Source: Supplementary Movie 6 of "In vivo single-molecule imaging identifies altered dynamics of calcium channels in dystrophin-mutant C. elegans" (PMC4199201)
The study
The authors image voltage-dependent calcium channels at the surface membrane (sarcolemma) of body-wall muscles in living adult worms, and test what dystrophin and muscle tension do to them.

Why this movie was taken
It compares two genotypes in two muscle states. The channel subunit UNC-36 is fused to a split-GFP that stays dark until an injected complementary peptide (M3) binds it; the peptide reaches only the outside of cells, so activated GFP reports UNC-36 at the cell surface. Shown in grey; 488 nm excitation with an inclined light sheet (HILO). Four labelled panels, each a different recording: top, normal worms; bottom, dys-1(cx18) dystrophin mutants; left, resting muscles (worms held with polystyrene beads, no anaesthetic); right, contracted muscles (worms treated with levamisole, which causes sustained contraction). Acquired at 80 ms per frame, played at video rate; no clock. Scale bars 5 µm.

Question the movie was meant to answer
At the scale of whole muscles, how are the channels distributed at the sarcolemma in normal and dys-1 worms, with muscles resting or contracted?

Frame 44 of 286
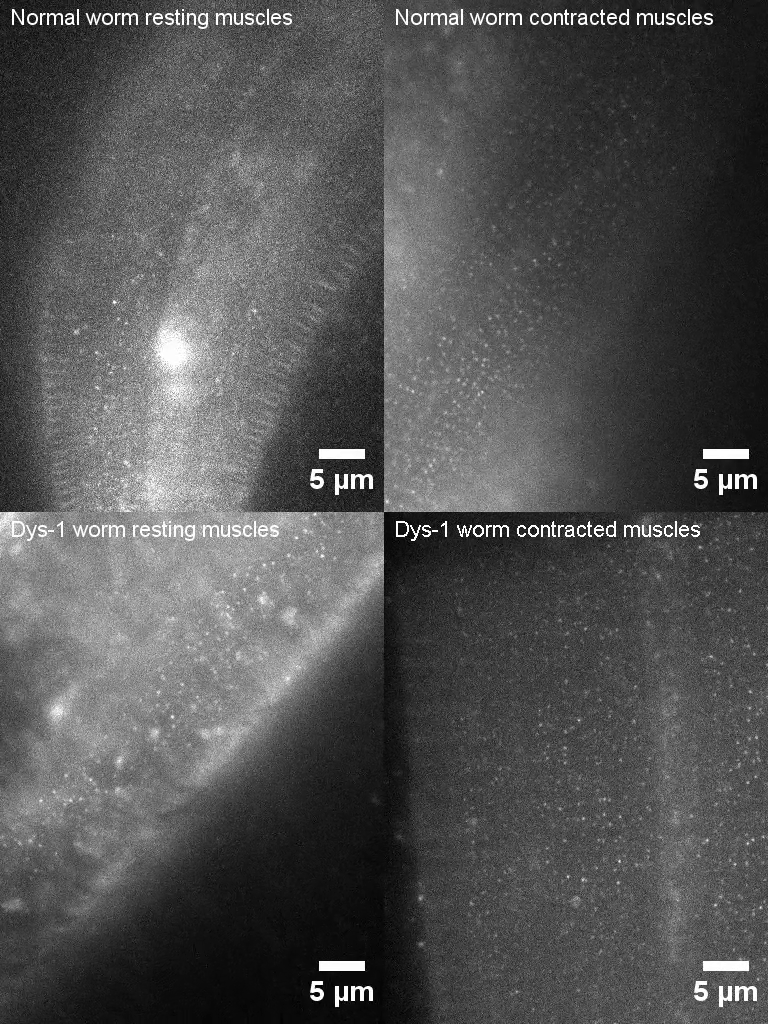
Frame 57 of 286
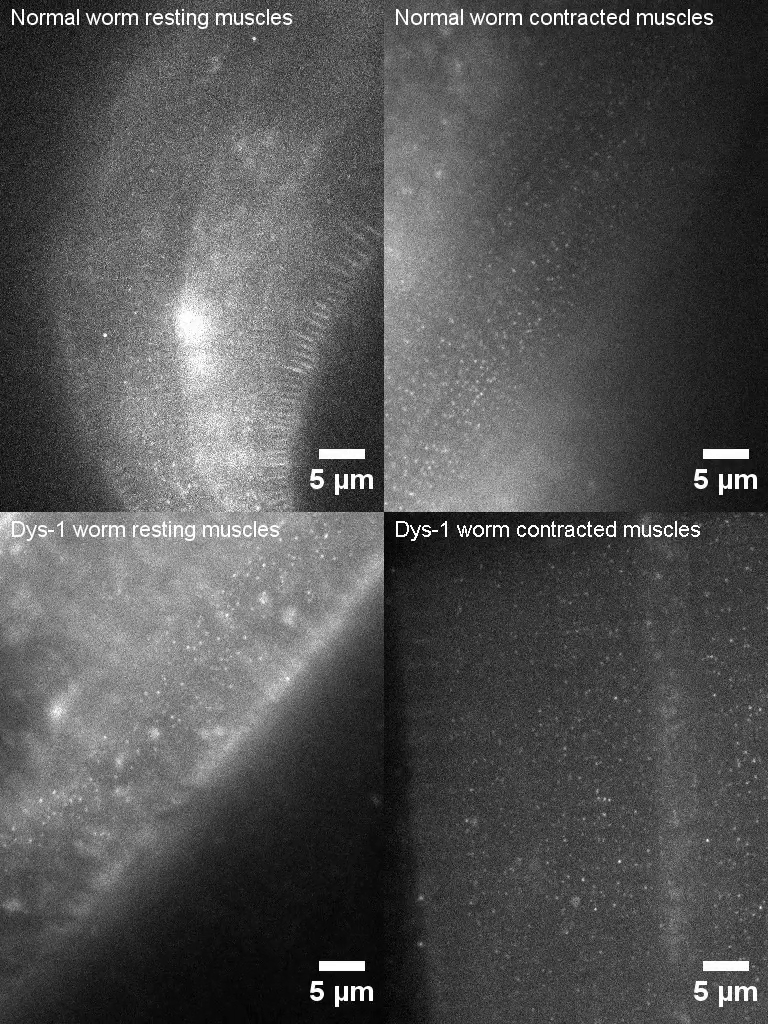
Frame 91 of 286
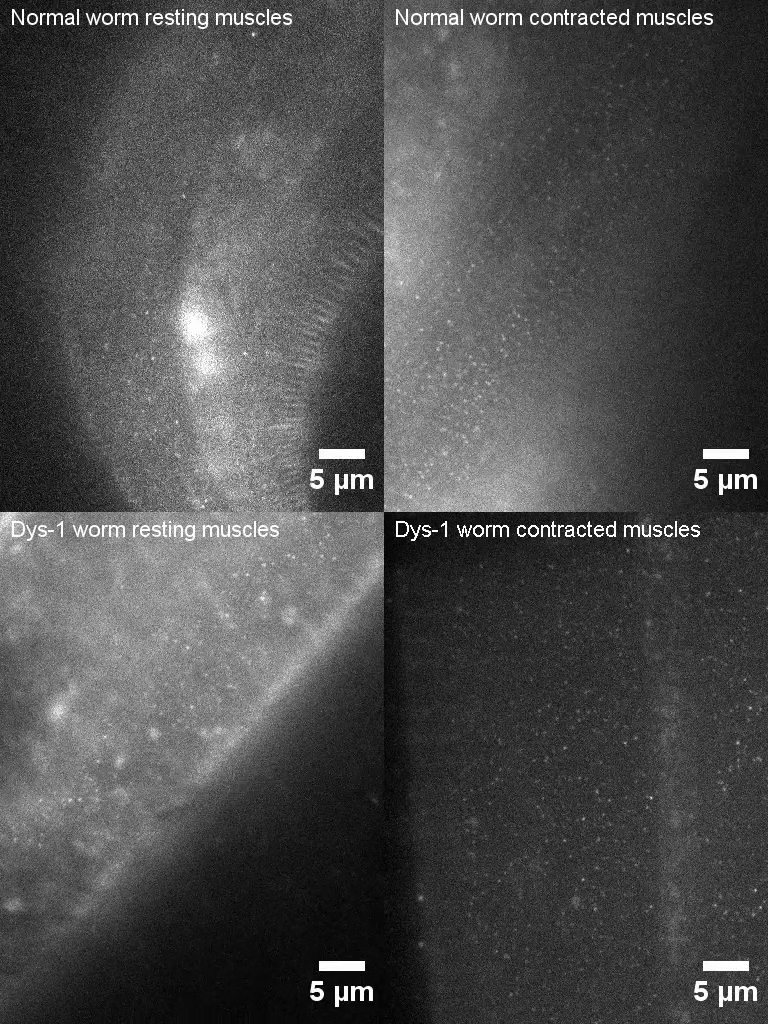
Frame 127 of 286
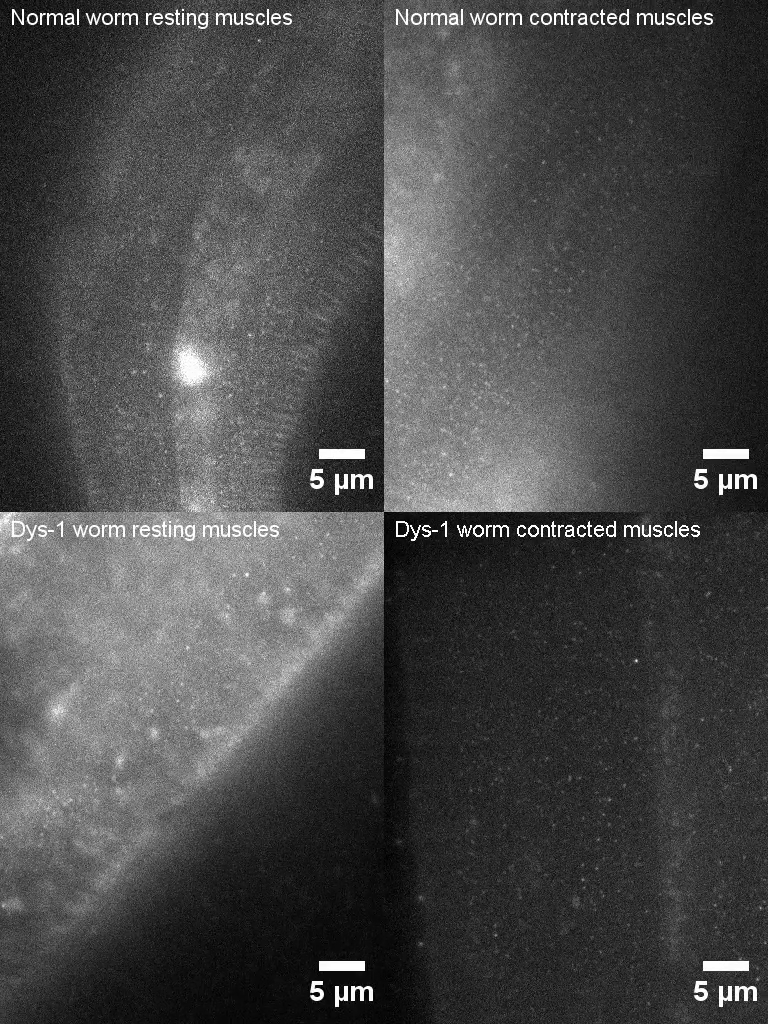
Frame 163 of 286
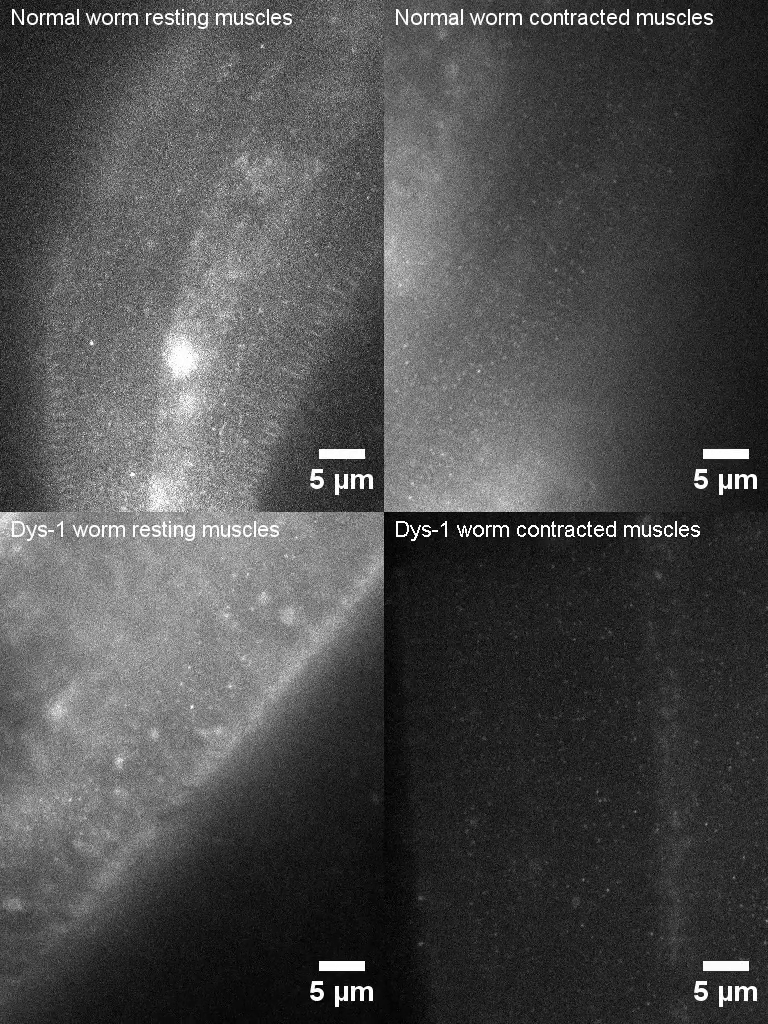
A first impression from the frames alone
Deep tissue slides along the body largely before the body swings sideways. Seen: in the bend, the bright structure moves nearly 3 µm along the axis by frame 44, while the sideways swing is about 1.4 µm and the larger swing of 3–5 µm follows. On the return it slides back about 4.5 µm around frames 115–127, and most of the sideways straightening comes later, up to frame 185. Muscle puncta beside it move far less along the body. Inference: the inner tissue is probably displaced by contraction or pressure elsewhere along the worm, with local bending following, rather than by the local bend alone. Known: gut moving ahead of the body wall has been described in crawling caterpillars. A visceral movement such as part of the defecation cycle is another possibility here, but the movie gives no evidence identifying it.

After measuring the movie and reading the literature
Deep tissue follows the shortening muscle, with overshoot
In one recorded worm, a bright internal structure moved about 6 µm along the body largely in step with the shortening muscle on the inner side of a bend, and once, as that muscle let go, it ran about 2 µm ahead and then moved back.

This is one bend and its return in one worm; nothing here can be repeated in the paper's other movies (0 of 3 opened, 0 of 3 other panels). The depth and identity of the structure are untested, and so is whether this is head or tail.

The first reader saw a bright two-lobed deep structure slide along the body before the body swung sideways. Most of the numbers hold. By frame 44 it has moved 3.0 µm along the axis and 1.0 µm sideways, and its axial movement reaches half about five frames before the swing does. On return it slides 4.2 µm in frames 111-126, when about a quarter of the straightening has happened.

Two corrections follow. The lead is not constant: clear in 1 of 3 moves, insecure in 1, and reversed in the last, where the structure lags by 3-5 frames. And muscle beside it moves little only on the convex side, about 1.3 µm. On the concave side striations close from 1.41 to 0.88 µm, 38%, and their teeth run almost parallel to the structure, while convex spacing stays near 1.5-1.65 µm.

The bend therefore needs no remote push, though one is not excluded. Over frames 1-70 structure position follows local muscle spacing (rms 0.39 µm), better than it follows the midline swing (0.62 µm), and tissue above y=200 hardly moves. The likely mechanism, inferred from timing and geometry in one plane, is that shortening draws nearby tissue along the axis at once while sideways displacement builds up later and further from the pivot. Convex-wall tissue, too, moves axially before laterally (42.5 vs 47.6).

The fit works less well on the return: held-out error is 1.05 µm. At frames 119-127 the structure is 1.3-2.2 µm beyond its predicted place, then moves back 1.2 µm; later it is 1.0-1.4 µm off the other way. This may be real slip of a loosely held organ, contraction of muscle out of view, or a change of depth, since brightness and focus change at these frames. Defecation is unlikely because one side shortens, but is not excluded.

The paper mentions only occasional body movements and closing of channel spacing in contraction; Figures 3-6 and the supplement text show nothing of deep tissue. The nearest paper opened, PMC5436637, describes large deformation of the worm brain with head swings without this timing. I judge this mainly ordinary bend mechanics, with one unexplained overshoot on relaxation.

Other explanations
(1) Remote contraction or internal pressure moves the viscera first (the reader's view). For: in frames 111-119, 1.4 µm of slide with only 0.3 µm of midline swing, then overshoot and move back; the structure's velocity leads local spacing by about 3 frames in 2 of 3 moves. Against: concave muscle is already relaxing in frames 111-119 (0.93 to 0.99 µm), local spacing fits the bend, and 1 of 3 moves has the opposite order. Not excluded; tissue outside the field is unseen. 0.15 as main cause. (2) Defecation contraction. For: a hold of about 5 s (frames 57-115 at 80 ms) with internal transport. Against: only one side shortens in the plane, whereas a posterior body contraction should be bilateral (established knowledge); no expulsion, cycle or orientation visible. 0.05. (3) Optical: roll, refocus, or a different slice of a tilted object. For: left striations fade while right ones sharpen by frame 59, and brightness and focus change at frames 121-123. Against as cause of the whole 6 µm: both lobes shift together (379/421 to 319/357 px) and deep texture above shifts the same way by less. 0.05 as main cause of the whole shift; about 0.3 for the 1-2 µm residue. (4) Splice or stage drift: no jump in frame differences, upper tissue nearly still. Below 0.02.

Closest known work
Nearest opened: PMC5436637 (keyword passages): the C. elegans brain translates and deforms greatly during head swings, and subtler motion remains after straightening on the centreline. Same: deep tissue moves and deforms with bending. Differs: no timing against muscle shortening or lateral swing in the passages read. PMC4199201 (opened): same recording type, nanodomains close up in contraction; no deep tissue or lag. PMC8523150 (opened, keyword passages): twitchin FRET in moving worms; passages read had nothing on viscera. By abstract opening only: PMC9492717 (defecation drives reciprocating gut flow) and PMC9199175 (Drosophila larval crawling mechanics). Caterpillar gut sliding ahead of the body wall is recalled from memory; searches did not return it, so it is a lead, not a test. What is left as new: axial timing of deep tissue against local striation spacing in one worm bend, and one overshoot on relaxation.

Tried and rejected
Patch tracking on right striations and ridge following lock on to neighbouring teeth; right-wall displacements and their timing are not relied on. The affine kymograph fit under-tracks (length ratio 0.72 against 0.62 from spacing), so its slip values (up to 2.6 µm in the bend) are upper limits and no concave-side slip is claimed for the bend. Spectral spacing has poor support at frames 51-53 and 124, so timing against spacing there is interpolated. The left edge clips late and can bias the last midline amplitude; the lag in the last move has its half-time before frame 175, but this remains a weakness. Midline swing as the predictor of structure position was tested and does worse than spacing. Other movies and panels gave no comparable bend. Not run, because the data cannot supply them: 3D tracking, gut and muscle markers, scoring of defecation.

